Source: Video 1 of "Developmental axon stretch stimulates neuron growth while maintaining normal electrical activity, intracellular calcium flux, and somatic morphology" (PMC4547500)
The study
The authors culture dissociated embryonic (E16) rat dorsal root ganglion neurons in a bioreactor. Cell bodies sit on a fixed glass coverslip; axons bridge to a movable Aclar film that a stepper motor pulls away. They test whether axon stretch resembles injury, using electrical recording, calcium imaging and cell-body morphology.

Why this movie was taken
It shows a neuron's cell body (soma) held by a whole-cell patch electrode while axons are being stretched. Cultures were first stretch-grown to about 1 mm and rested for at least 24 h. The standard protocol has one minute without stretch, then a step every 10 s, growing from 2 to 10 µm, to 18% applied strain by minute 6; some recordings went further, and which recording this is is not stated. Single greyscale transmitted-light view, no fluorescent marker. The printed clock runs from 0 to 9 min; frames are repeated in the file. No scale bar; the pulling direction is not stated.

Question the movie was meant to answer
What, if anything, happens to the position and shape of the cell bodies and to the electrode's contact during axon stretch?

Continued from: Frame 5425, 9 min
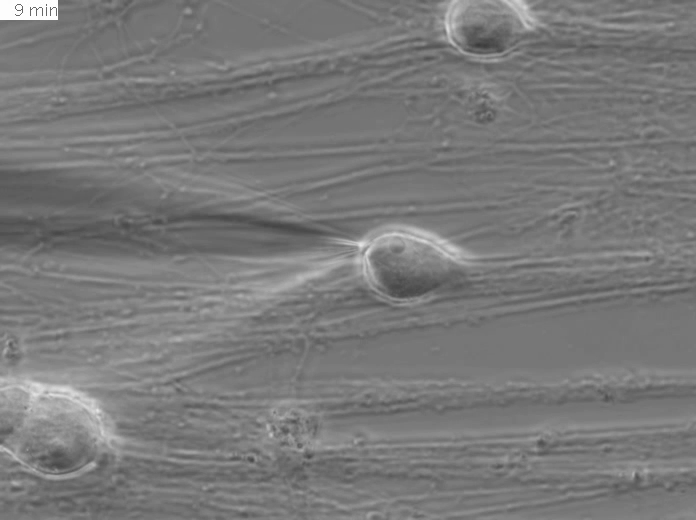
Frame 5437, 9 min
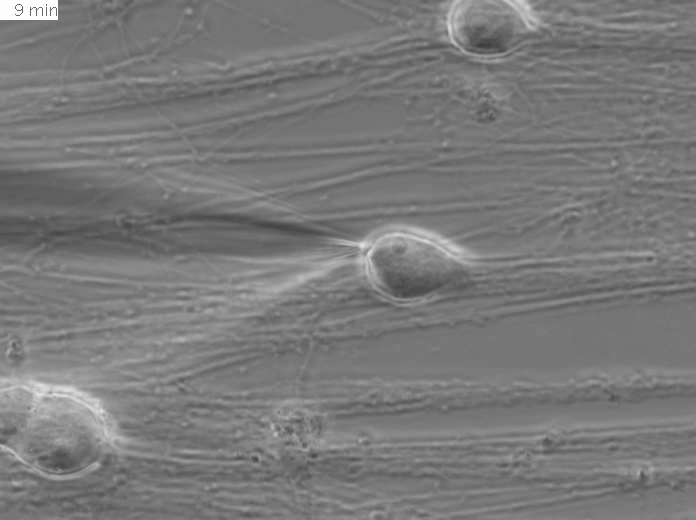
The axons have been drawn on by one more small increment, and the cell bodies again receive only part of it. Granules on the lower fascicles sit about 5% of a soma diameter farther on near the lower-left neuron and 6–7% farther along the pull, so the fibres between lengthen by well under 1%. The lower-left soma follows by about 4%, the patched and upper somata by 2–3%. The change appears as a single jump at another apparent join in the recording, so its speed is unknown.

A granular cluster beside the lower-left soma, on the side away from the pull, moves by the same amount as that soma. The cell and the fibres just behind it therefore shift together here.

Within the patched cell, the nucleolus and outline advance by 2–4% and the pipette tip by about 1%, so the contact takes up a little more separation without a visible break. The taper persists without blebs or swelling. The image cannot show electrical seal quality.

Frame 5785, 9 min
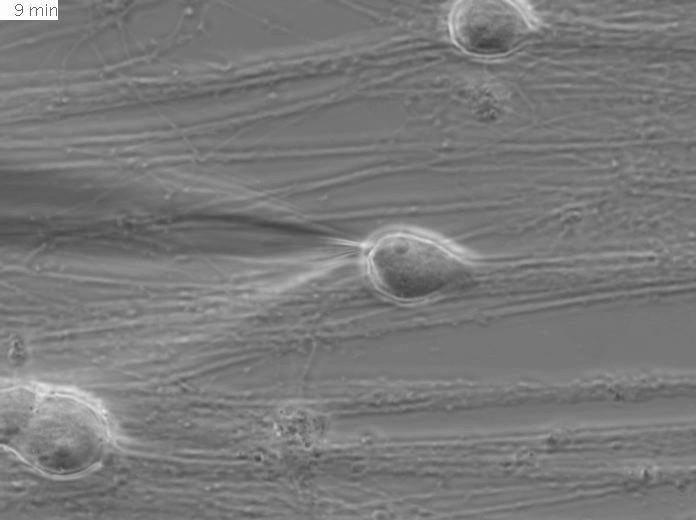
The axons take two more small steps of stretch and keep them, with the cell bodies again receiving only a fraction. Granules on the lower fascicles advance once early and once about midway, each time settling without recoil. They gain about 3–4% of a soma diameter near the lower-left neuron and 4–6% farther along the pull. The lower-left soma follows by 2–3%, the patched and upper somata by about 2%, close to the limit of judgement. The granular cluster behind the lower-left soma again moves with the cell rather than past it.

The patched soma's tapered end may reach slightly farther toward the pull, as if its process were drawing on it, but softer focus could explain this. Its nucleolus stays off-centre, and the pipette tip advances with it by a similar small amount. A narrow, pale gap remains between the tip and the rear membrane, probably bridged by drawn-out membrane. The cell therefore shows small displacement rather than clear deformation, and the electrical seal remains unseen.

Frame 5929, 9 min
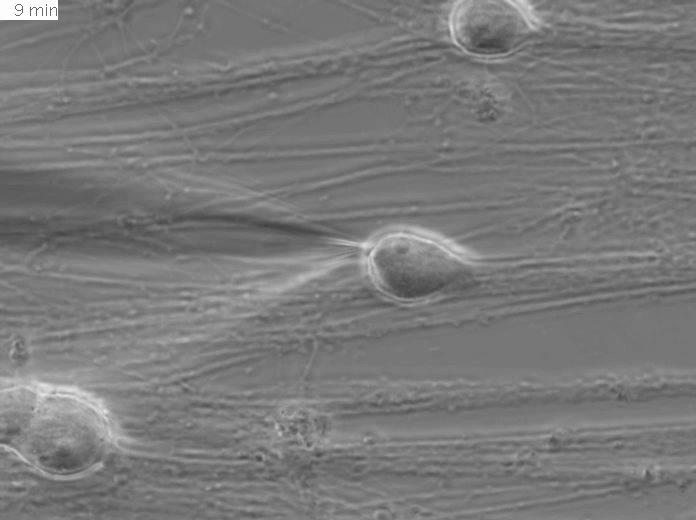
The axons take up a last small step of stretch at the start of the interval and then hold, while the cell bodies stay almost where they were. Granules on the lower fascicles advance by about 1.5–3% of a soma diameter toward the pulled side, slightly more farther along the pull, and settle without recoil. All three somata shift by about 1%, close to measurement error. Axon extension and adhesions to the glass and neighbouring fibres probably absorb most of a load this small before it reaches the somata.

The patched soma keeps its off-centre nucleolus and taper. Its tapered end does not clearly reach any farther toward the pull, so the slight lengthening I suspected in the last note gains no support and was probably a focus effect. The pipette tip now lies just outside the rear membrane, joined to it by a short pale bridge that is probably drawn-out cell membrane. The visible connection has therefore outlasted repeated loading and one partial unloading by yielding at the patch, although the image cannot show seal resistance or excitability.

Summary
Rat sensory neurons sit on fixed glass while their bundled axons are pulled by the film. The axons take up most of the movement by lengthening and sliding over the glass, and the somata are dragged after them to a lesser degree. The movie looks like twelve pieces of about equal length joined together, so jumps at the joins show distance but not speed. Within pieces, the axons advance in small, evenly spaced steps, each slowing into a hold, as expected of viscoelastic fibres on a stepping film. They advance at 0–1 min, stand still from late minute 1 until about 4 min, advance to about 7 min, retreat once, rest to about 8 min, and advance again. Over the whole movie, granules on the lower fascicles travelled about 0.9 soma diameters near the lower-left neuron and about 1.3 farther along. The fibres between therefore lengthened by roughly 10–20%, if granules report the fibres faithfully. The outlines of the patched and upper somata moved nearly half a diameter, the lower-left soma about 0.65. Adhesions probably hold the somata back; none are visible. No fascicle visibly broke.

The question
Position is clear: all three somata shift toward the pull, less than their axons, while particles near the patched cell stay nearly still. The electrode stays connected, but the contact yields. At 0 min the pipette mouth overlaps the edge of the soma; by 3 min the cell has slid until the mouth lies at its edge; by 9 min the tip is just outside, joined by a short pale bridge. That bridge is probably a membrane tether: in Supplementary Video 4, apparently the same cell, withdrawing the pipette draws out a long strand while the soma moves little. Shape changes only modestly. No swelling, blebs or rupture appear. The more teardrop-like look after 5 min coincides with refocusing and cannot be taken as elongation. Within each focus setting, however, the patched cell moves unevenly, its nucleolus and electrode side lagging behind its lower flank. Seal resistance cannot be seen.

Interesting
1. The patched soma shears or rolls against its electrode. From 6 to 9 min the tip and nucleolus advance by about 15% of a diameter, while the flank against the lower fascicles advances by about 24%; the unpatched upper soma's edges move more evenly. The electrode may therefore add a deformation that stretch alone would not cause. I am fairly confident of the unequal motion and less so of its cause; imaging membrane and nucleus in three dimensions, with and without a pipette, would test it.

2. Neighbouring somata follow unequally, the lower-left one, which adjoins another cell, moving farthest. Differences in adhesion or fascicle coupling could set how much tension reaches each soma. I am confident of the motion, not the cause; imaging vinculin or paxillin, varying the laminin coating, or traction-force microscopy would help.

3. Lower axons retreated once at about 7 min, after an expected step failed to appear, then advanced again. This suggests stored elastic tension released by film easing or attachment slip; chick sensory axons also behave as viscoelastic solids (PMC7190353). I am fairly confident of the retreat, but most of it falls at a join, so neither its speed nor its cause is known. Unbroken imaging with logged film position would distinguish these.

